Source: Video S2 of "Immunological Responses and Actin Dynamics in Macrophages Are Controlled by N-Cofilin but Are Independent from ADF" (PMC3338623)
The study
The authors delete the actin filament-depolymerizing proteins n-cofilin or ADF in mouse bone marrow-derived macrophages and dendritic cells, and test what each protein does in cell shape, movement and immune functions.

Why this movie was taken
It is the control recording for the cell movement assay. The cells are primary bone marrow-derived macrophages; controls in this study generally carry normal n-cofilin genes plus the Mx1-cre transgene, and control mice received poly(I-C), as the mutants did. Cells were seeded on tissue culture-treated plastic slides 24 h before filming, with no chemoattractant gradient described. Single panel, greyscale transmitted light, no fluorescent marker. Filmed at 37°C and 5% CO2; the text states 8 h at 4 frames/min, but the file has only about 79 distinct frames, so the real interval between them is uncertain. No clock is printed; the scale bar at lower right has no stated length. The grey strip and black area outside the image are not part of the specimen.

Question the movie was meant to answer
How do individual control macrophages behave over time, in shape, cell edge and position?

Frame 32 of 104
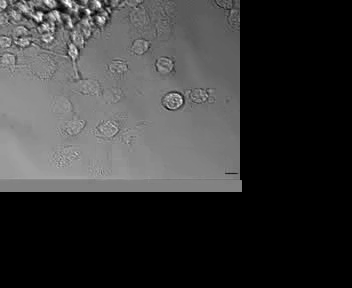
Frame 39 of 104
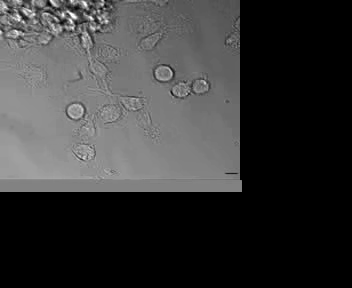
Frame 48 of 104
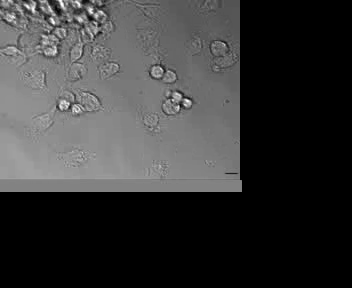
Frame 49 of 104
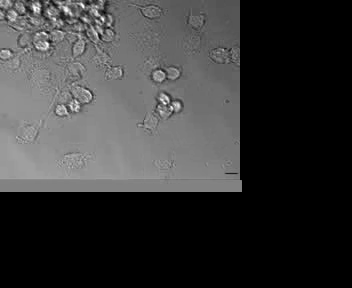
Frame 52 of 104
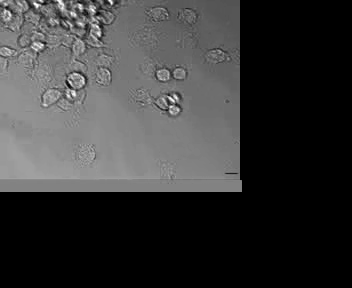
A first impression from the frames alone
The bridge from the cluster runs along one corridor through most of the movie, long before the tethered cell is recognised. Seen: a spindle or taut process spans nearly the same line from the cluster margin at 23, 28-39, 42-49, 56-73 and 75-104, and often ends near the same place. The notes follow the tethered cell only from 57. Different-looking cells take up the line at different times, while the wide stretch of margin beside it rarely sends out anything as long. Known: migrating cells can leave retraction fibres, membrane tracks or deposited matrix that guide later cells. Inference: either one macrophage keeps this anchored arm for most of the recording, or successive cells reuse an adhesive trail or a substrate flaw. The kinked mark near the distal end has been assigned to the optical path because it recurs in the mutant movie. If that is wrong, it could be a scratch that cells grip. Either reading would mean that position here is set by a local anchor or path rather than by free random crawling.

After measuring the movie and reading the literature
Recurring macrophage strand from a clump, not fixed
In one movie of normal mouse macrophages, straight cell arms or stretched cells were detected again and again on one side of a single dense clump (51 of 71 frames), but the line shifts by about a cell width, a second bridge leaves the same clump, and the nearby mark is probably dirt in the optical path.

Two tests that would settle the cause could not be completed: following cells through the corridor, and measuring the strand's root against the clump margin. What follows about one cell or many, and about what moves the strand, is therefore inference from one clump in one movie.

A dense clump of control macrophages fills the upper left, and the first reader saw a bridge repeatedly leaving it along one corridor. The recurrence is real. A straight-line detector finds strong lines in 51 of 71 distinct frames at x 50-90, against 7-23% in equal windows elsewhere, including the left window under the same margin; matching frames for cell texture keeps the gap (61% against 6-23%). But the window was chosen after looking, straight cell edges also score, the corridor fails to beat both neighbours in 16 of 71 frames, and a loose threshold barely separates it from the next bin.

The stronger claim, one line to one place, fails. The line stays near x 78 (sd 5) until about frame 73, then slides left by about a cell width and tilts. It meets the kinked mark in 30 of 65 fits, from 20% to 83% by epoch. Nor is it unique: a second bridge leaves the right of the clump in 21 of 71 frames.

The kinked mark is probably optical dirt. It and a C-shaped mark recur in the mutant movie, and the transform they define lines up 12 of 14 specks, where chance gives 3%. Against this, a horizontal rescaling had to be assumed, debris lies beside the mark in the mutant movie, and I could not see the mark in the published still.

Along the band I see stalked cells, spindles, bare arms, parallel strands and files of cells. I read this as several cells in turn, stretched between the clump and spread neighbours, the root shifting as the clump shrinks (60%). Frames are nearly uncorrelated in the corridor (median 0.09), so one long-lived arm (18%) is not excluded, and the 44-frame run and pooled persistence would fit it. A deposited trail (10%) fits the steadier first half, not the slide.

The source passages read do not discuss the bridge; Fig. 4B shows it, uncommented. The nearest paper opened, PMC6787037, reports long macrophage bridges; what is left as new is only their recurrence on one side of one clump. No other movie shows a clump, so repetition is untestable.

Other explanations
1) One macrophage keeps one anchored arm for most of the recording: about 18%. For: 44-frame unbroken detection at >7, pooled persistence. Against: changing forms, frames with only separate cell bodies on the line (48-53, 88), sideways slide. Untested for identity.
2) Successive cells reuse a deposited trail: about 10%. For: 5 px sd over 22-73. Against: the line then leaves that path by a cell width; no trail in the median image, though transmitted light would probably not show one. Deciding tests (membrane or fibronectin label) cannot be run on these files.
3) Substrate scratch gripped by cells: about 4%. Against: kink and C mark match Video S3 (correlations 0.91, 0.89), and the transform fixed by them places 12 of 14 specks (8 of 10 at a stricter cut) within 2.5 px of S3 specks, null mean 3%, p 0.002. One speck pattern with different cells points to the optical path. For, or unexplained: the two marks shift by different amounts (+25, +29 px), so a horizontal scale of 0.92 had to be assumed; debris comes to lie beside the kink in S3 from about frame 52 (by eye); the kink is not visible where expected in the Fig. 4B still (by eye, low resolution); strands do end at it in 98-104. Moving the stage would decide; not possible.
4) Margin geometry and crowding alone: about 8%. For: second bridge in 21 of 71 frames. Against: texture-matched comparison, which covers crowding but not margin shape.

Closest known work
Nearest opened: PMC6787037 (passages). Bone marrow-derived macrophages on plastic form long protrusions, mean 45 um across conditions, some resembling tunnelling nanotubes. Same: cell type, long bridging processes. Differs: fluorescent counts and co-culture; the passages read show no repeated strand from a clump. Left as new: only that strands recur on one side of one clump through one movie.
PMC8257581 (opened in passages): cells leave long-lived footprints that decide later paths. Same: path reuse. Differs: micropatterns and conditioned substrates; no macrophage clump in the passages read.
PMC10431708 (opened in passages): fibroblast membrane tracks guide cancer cells. Differs: cell types; tracks seen directly.
Not opened, search opening only: PMC3367809 (chain migration model), PMC6335276 (macrophage adhesion through alphaV-beta3 and Myo1F), PMC11473597 (migrasomes).
Eight title/abstract searches found no report of one corridor reused from a macrophage clump; not exhaustive.

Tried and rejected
Minimum and median projections of all frames: dominated by title frames or cell clutter. Kink search limited to 6 px found no match in S3; widened in a check. Clump mask leaked into cells, so margin-normalised occupancy and root position could not be measured. Steep-ridge map looked like two corridors; the kymograph showed one band that slides. Template tracking gave short tracks and no identity. Pooled step test (7.4 v 11.9 px, p<0.001) is largely due to the slow slide, since within-epoch tests give p 0.10 and 0.15; not counted as proof of one object.

